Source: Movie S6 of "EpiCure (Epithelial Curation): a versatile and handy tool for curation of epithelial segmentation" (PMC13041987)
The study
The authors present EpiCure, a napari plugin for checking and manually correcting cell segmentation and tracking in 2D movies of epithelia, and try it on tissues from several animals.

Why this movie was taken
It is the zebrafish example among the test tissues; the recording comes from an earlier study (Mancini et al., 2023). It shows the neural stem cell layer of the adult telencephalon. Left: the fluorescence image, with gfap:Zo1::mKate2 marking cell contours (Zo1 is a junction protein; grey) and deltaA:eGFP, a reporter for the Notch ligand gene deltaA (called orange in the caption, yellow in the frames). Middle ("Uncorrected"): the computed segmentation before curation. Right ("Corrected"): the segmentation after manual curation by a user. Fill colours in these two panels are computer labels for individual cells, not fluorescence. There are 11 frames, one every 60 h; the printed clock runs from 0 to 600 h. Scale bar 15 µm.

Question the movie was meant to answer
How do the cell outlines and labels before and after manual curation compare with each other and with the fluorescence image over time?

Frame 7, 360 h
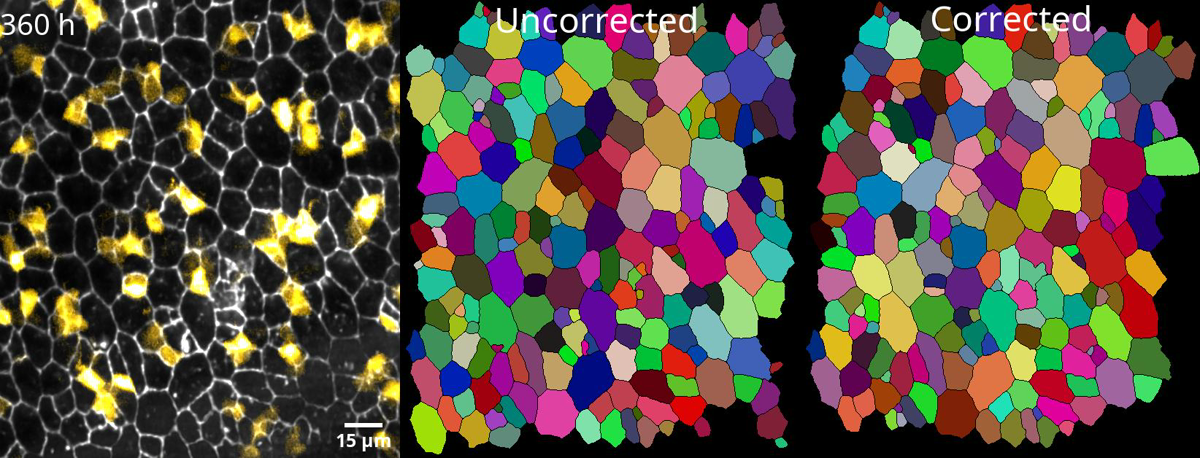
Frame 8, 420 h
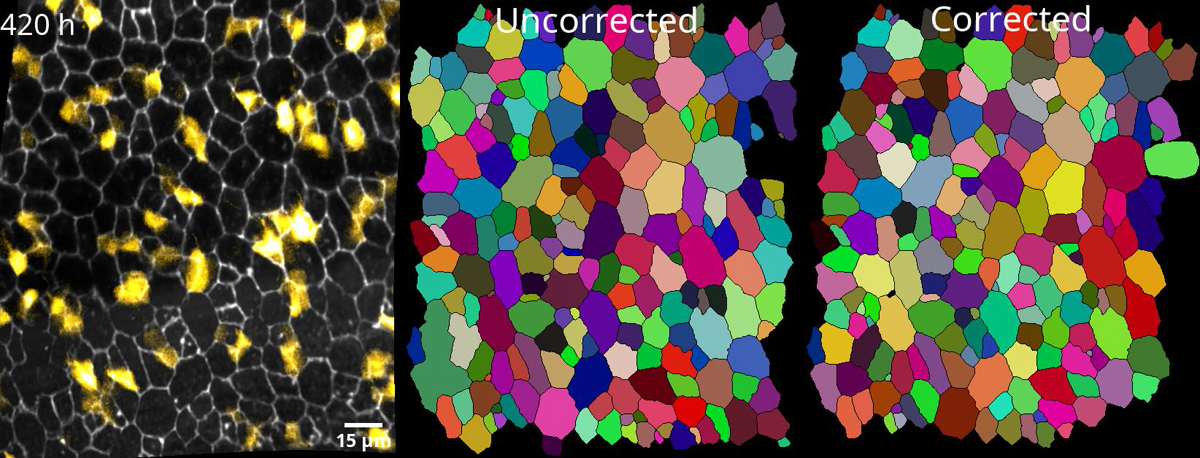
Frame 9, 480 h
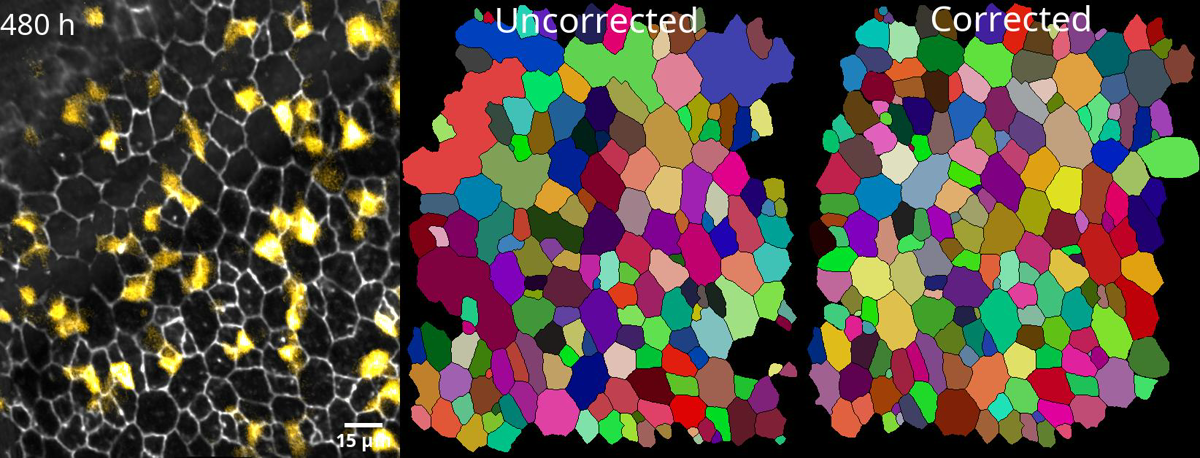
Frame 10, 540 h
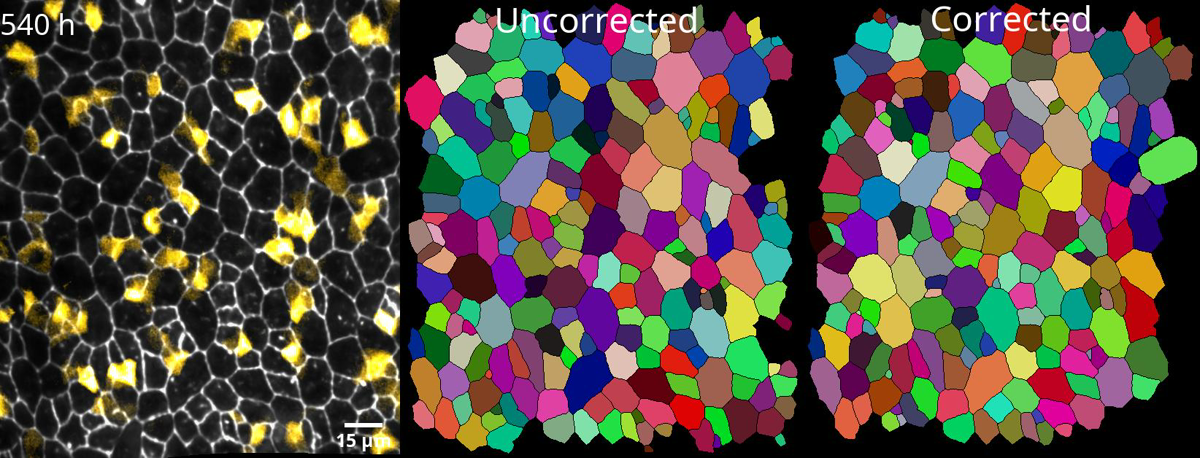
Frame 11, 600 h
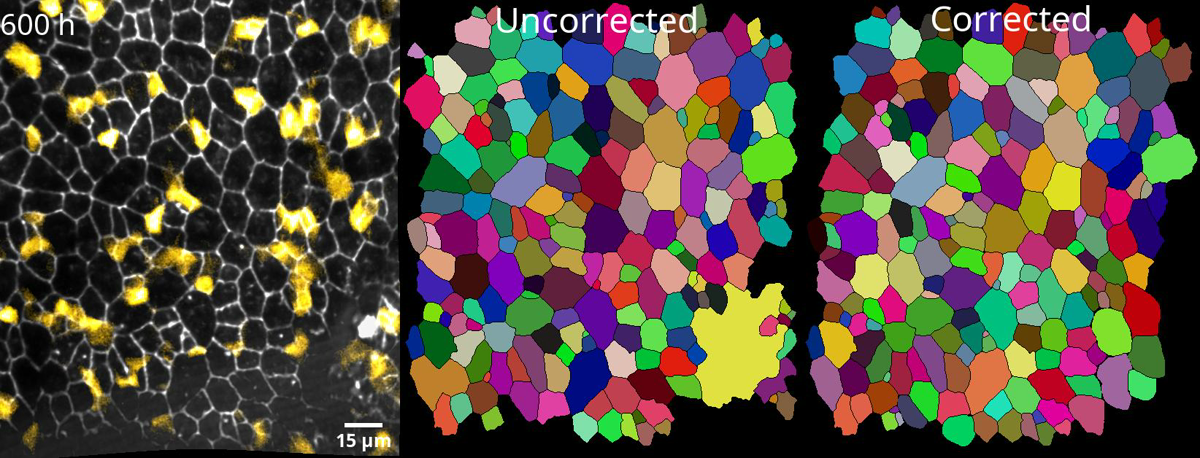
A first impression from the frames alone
One deltaA-positive patch narrows and fades while an adjacent daughter gains deltaA. Seen: the lowest GFP patch of the group is bright and separate at 420 h, dimmer at 480 h, a thin band at 540 h and only a faint streak at 600 h. Over the same frames the neighbouring daughter goes from no GFP to faint to bright and compact, while nearby positive cells stay bright, so global dimming does not explain the loss. Inference: a committed cell may be descending or switching off and its departure could release a neighbour from inhibition, a local replacement. The opposite reading is that the same GFP-filled body slides beneath the new daughter, with no new onset.

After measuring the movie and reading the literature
New deltaA daughter appears before neighbouring deltaA patch fades
In one adult zebrafish brain stem-cell sheet, a large cell without deltaA divides and one daughter slowly switches deltaA on, as already published for such divisions; a bright deltaA patch beside it does fade, but visibly only after the daughter has started, so this single case does not support the idea that the fading set the daughter free.

The decisive test, following both cell bodies in 3D, cannot be run on this projected movie. What follows is one event in one sheet.

The first reader saw a deltaA-positive patch fade while a neighbouring new daughter gained deltaA, and suggested that loss of the first released the second from inhibition. Both changes are real, but the order is not as described. The patch has the same mean brightness at 480 h as at 420 h (142 and 143 units) and falls clearly only at 540 h (65) and 600 h (52). The daughter territory has almost no GFP at 420 h (core 6), is positive at 480 h (114), and reaches 257 at 600 h. Other positive cells hold steady.

The curated labels show what the cells are. The patch has no apical outline. It lies beneath the large GFP-negative mother and appears continuous with a small positive cell at the group's edge, which still has a 33 um2 apex with GFP at 600 h. It has narrowed, but neither left nor switched off. The mother divides by 480 h. One branch turns positive and is split again in the labels; the compact spot lies over its two smallest descendants. Those later splits rest on weak contours.

One GFP body sliding under the daughter is not favoured: at 480 h the undimmed patch and the faint daughter coexist with a nearly dark gap between them. Against this, a strand joins them from 540 h, so overlap cannot be excluded.

The onset needs no special cause. Of 10 mothers dividing in this sheet, 8, this one included, gave a GFP-positive branch; one is unclear and one was followed for a single frame. The study cited as source of the recording reports that deltaA starts after division, in one daughter, in all 40 deltaA-negative divisions, and that bodies balloon beyond their apices. The EpiCure figures and supplements do not analyse deltaA.

I tested the proposed link across the sheet. Nearby GFP loss was not unusual before such divisions (0.43 matched percentile, n=6). After them it was somewhat raised (0.70, n=8, p=0.024), but not at a wider radius (0.61, p=0.14), and this case is ordinary (0.71 to 0.43). Raised loss afterwards is the wrong order for release, and pushing aside would give the same. It counts mildly against full independence. Because eGFP is long-lived, earlier loss of transcription in the fading cell remains possible.

Verdict: known asymmetric deltaA onset beside a separately thinning patch; local replacement is not supported, and the cause of the fading is untested.

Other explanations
1. Local replacement, fading releases the neighbour (about 5%). For: same place, same 180 h; eGFP is stable, so transcription in the fading cell could have stopped before its GFP fell. Against: visible order is reversed (n=1); GFP-positive neighbours remain beside the lineage; no excess neighbouring loss before division (mean matched percentile 0.43, n=6, p=0.72; low power).
2. One GFP body sliding under the new daughter (about 10%). For: strand at 540-600 h; bodies are known to balloon beyond apices. Against: patch and daughter GFP coexist at 480 h with a dark gap and an undiminished patch; patch plus daughter GFP is 106, 128, 114, 161 thousand units, not conserved (windows also catch other GFP).
3. The new deltaA-positive daughter displaces or inhibits the old patch (about 5% as sole cause). For: order of events; weak post-division excess. Against: gone at 35 px (mean 0.61, p=0.14), this case not exceptional, displacement not separable from signalling.
4. Gain, bleaching, focus: rejected for the pair (flat sheet median). Frame 9 has a local Zo1 focus/contrast loss above this site, but the patch there is unchanged.

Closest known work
Nearest: PMC10854430 (Mancini 2023, opened), cited source of this recording. Same: in all 40 divisions of deltaA-negative stem cells deltaA starts after division, in daughters or one time point later, in one daughter; higher deltaA in the smaller daughter predominates over time; apparent spread of GFP into neighbours is explained by bodies 'ballooning beyond their apical surface'; non-dividing cells rarely switch (9 off, 5 on, of 703). Left as new: only the pairing with a neighbour's fading, which the passages I read do not test; here it is one coincidence plus a weak trend.
PMC11607687 (opened by keyword): re-analysis of these recordings; delaminating cells are all deltaA-positive and about 9 um2 at the time point before they leave. The teal cell is still 33 um2.
PMC13136484 (opened by keyword): deltaA inhibition plus Jagged1b induction; Notch3 signal does not correlate with number of deltaA-positive neighbours, in static tissue.
Dray 2021 (PMC8363814): not opened; seen only as a reference; local feedback on activation, a lead only.

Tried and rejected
First label segmentation failed; replaced by flat-colour segmentation (183-210 regions per frame, some fragments). Search for switching in long tracks: 1 on, 4 off of 146; the teal cell is not among the off cells. First neighbour-loss test mis-scored this case as OFF because signal moved to later labels; redone with hand-checked sites and matched controls. My 'no-onset' comparison in a check (0.52, n=3) is withdrawn: a check shows (144,69), (169,163) and probably (155,411) become positive later. The test in checks left out one eligible division, (164,179); included in a check. Site (299,254) had GFP overlapping the mother (71), and (39,337) is unclear; without those two and the case itself n=5, mean 0.76, p=0.022. Gain and bleaching rejected. The 'delamination-like' count (55) is inflated by fragments and not used.

